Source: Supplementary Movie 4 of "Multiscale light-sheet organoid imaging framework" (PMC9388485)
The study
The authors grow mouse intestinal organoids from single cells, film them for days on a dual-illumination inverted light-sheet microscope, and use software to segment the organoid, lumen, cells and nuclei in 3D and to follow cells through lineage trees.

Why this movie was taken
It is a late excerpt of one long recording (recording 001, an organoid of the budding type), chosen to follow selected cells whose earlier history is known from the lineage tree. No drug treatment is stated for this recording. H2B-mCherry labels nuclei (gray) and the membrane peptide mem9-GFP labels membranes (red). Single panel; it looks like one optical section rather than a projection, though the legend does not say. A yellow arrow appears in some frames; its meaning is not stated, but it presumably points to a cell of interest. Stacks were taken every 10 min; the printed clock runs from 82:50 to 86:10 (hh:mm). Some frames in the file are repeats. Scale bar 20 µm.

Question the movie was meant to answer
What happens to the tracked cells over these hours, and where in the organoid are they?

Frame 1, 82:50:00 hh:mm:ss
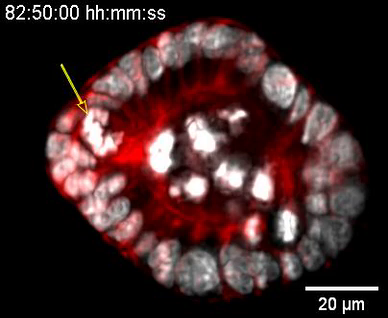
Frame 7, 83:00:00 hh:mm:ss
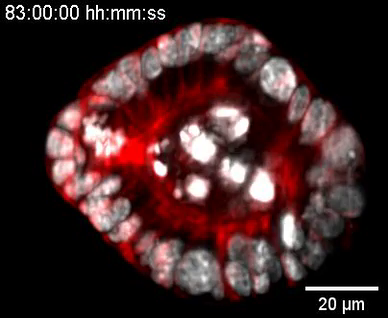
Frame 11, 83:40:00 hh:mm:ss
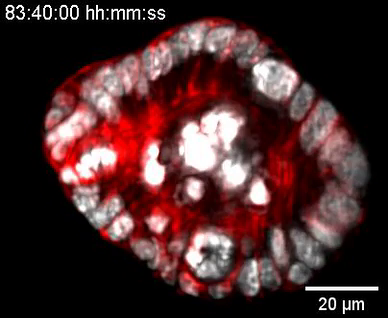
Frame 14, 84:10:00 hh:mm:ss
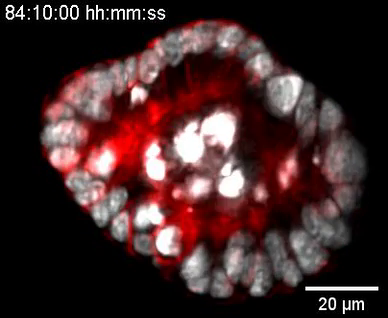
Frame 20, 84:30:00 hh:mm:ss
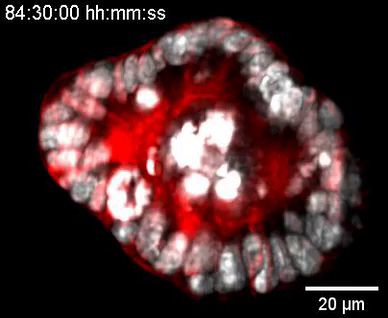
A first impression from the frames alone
A daughter of an oversized mitosis condenses into a plate-like mass and fragments about 100 minutes after birth. Seen: a wide, ragged H2B-mCherry figure gives way to two masses at 83:10, and both marked positions hold interphase-looking nuclei at 84:20. The mass arrowed at 84:50 is clumpy, apical and metaphase-like. At 85:00 it is unequal pieces, and by 85:30 dense caps lie in the lumen. Known: the background legend concerns progeny of merged nuclei, and epithelial cells do not normally divide again within two hours. Inference: the cell may have condensed prematurely as in mitosis, with damaged or missegregated DNA, and died from that state rather than by ordinary apoptosis. A delayed lethal effect on one daughter would be a quality-control step that removes abnormal cells after division instead of blocking division.

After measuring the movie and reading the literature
Both daughters of an oversized division die
In one mouse gut organoid, one unusually large dividing cell makes two daughters that first look normal and then, by the authors' own tracking, both die and are shed into the central cavity; one of them seems to condense and break up on the way, more like ordinary cell death than a second division, though this was not tested with a death marker.

Not testable here: how the cells die and why. There is no death or cell-cycle reporter, no 3D stack and no usable DNA measure. What follows concerns one mitosis and its two daughters in one organoid.

The movie follows progeny of nuclei that merged earlier. At 82:50 a wide, ragged mitotic figure sits at the bud tip; by 83:10 it has parted into two masses of similar section area, 29.8 and 27.4 µm2. At 84:20 the authors' arrows mark two interphase-looking nuclei. At 84:50 the arrow marks a bright, lobed apical mass; ten minutes later two small pieces remain in section, and by 85:30 caps and crescents lie in the lumen. The sequence is real in outline.

Is the mass the lower daughter? The arrowed nucleus' slot empties (209 to 65) as the mass appears just apical to it, in line with the arrows. Against this, a daughter of a second oversized mitosis was nearer at 84:30 (3.1 against 8.3 µm), although its slot emptied a frame earlier. Identity is likely, not proven.

Does it die from a mitosis-like state? The daughters of the arrowed division parted 68-85 degrees from the plate axis; the mass's pieces lie only 12-19 degrees off its long axis (one mass, one control). Small beads and crescents followed. Area loss (0.61 against 1.06) is no evidence, because the second oversized mitosis also lost most of its in-section area (85.8 to 24.0 µm2). The chromosome-like edges of the mass favour the first reader. On balance premature mitosis is not supported, and apoptosis is inferred.

One daughter only? No. The 85:30 arrow and caps lie by the upper sister's place, which shows fragments at 85:20 and then empties (91 to 30). The Fig. 5f inset marks 2 of 2 daughters dead, with no further division. The first reader probably joined two sisters' deaths into one.

The paper already holds the core: Fig. 5f,g, the text and the movie legend show this lineage discarded into the lumen, with about 46% extrusion for merged progeny against about 5% for others. Two Fig. 5g labels differ from the movie clock by 20 min for what look like the same sections. Deaths of tracked sisters in organoids (PMC9708068) and delayed death after multipolar tetraploid mitosis (PMC3208627) are known. What is left is the nuclear shape of one dying cell; the other movies cannot test it.

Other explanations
1. Premature mitosis or mitotic catastrophe of one daughter (first reader), about 8%. For: plate-like, lobed, apical mass at 84:50. Against: pieces separate along, not across, its axis (n = 1); no division in the authors' track; the sister is also marked dead.
2. The 84:50 mass is a different cell, for example a daughter of the second oversized mitosis at 83:40-83:50, about 15%. For: 3.1 vs 8.3 µm away; the Fig. 5f inset has another merged-progeny track dividing at about 83:45 (my reading), 2 of 2 daughters 'dead'. Against: the authors' arrow; slot timing. It would still be death of merged-lineage progeny.
3. Unrelated normal mitosis dividing partly out of plane, about 5%. For: an in-section area drop also occurs in a real mitosis (85.8 to 24.0 µm2). Against: authors' arrow; small pieces aligned along the plate.
4. Display or focus artefact, about 2%. Repeated frames, saturation and focus changes exist, but the sequence runs over several distinct time points and the reference epithelium changes little (median 123 to 112 from 84:40 to 84:50, 117 to 117 from 85:20 to 85:30).

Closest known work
Nearest: PMC9388485 (source, opened): same cells and same fate. Left as new: only the nuclear shape on the way (interphase-like interval, lobed mass, break-up along its axis), from one cell.
PMC9708068 (opened, passages): mouse intestinal organoid crypts tracked; deaths scored as extrusion of whole nuclei or disintegration of nuclei in the sheet; both sisters died in 9% of pairs, one in 14%. Same: death of tracked sister cells in organoids. Differs: not selected for merged or polyploid lineages.
PMC3208627 (opened, passages): tetraploid cultured cells; its discussion says most daughters of multipolar mitoses die in the next interphase or after one more mitosis. Same: delayed death of daughters. Differs: 2D culture, multipolar; here two poles are seen.
PMC5702049 (not opened; abstract): sister placement in intestinal organoids; no polyploid death in the text seen.

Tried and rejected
H2B content of the two daughters: 26.1 vs 25.3 units in one section, clipped and not 3D, so not a test of missegregation. Area conservation as a sign of mitosis: rejected, because the second oversized mitosis fails it (85.8 to 24.0 µm2). A small mitosis at lower right as a normal control: missed by the segmentation, so the geometry test rests on one control. Movie 1 at 83:00 and 84:40: projections too small and saturated. Death rate of normal-sized mitoses: not measurable here. A check printed nothing and is not used.

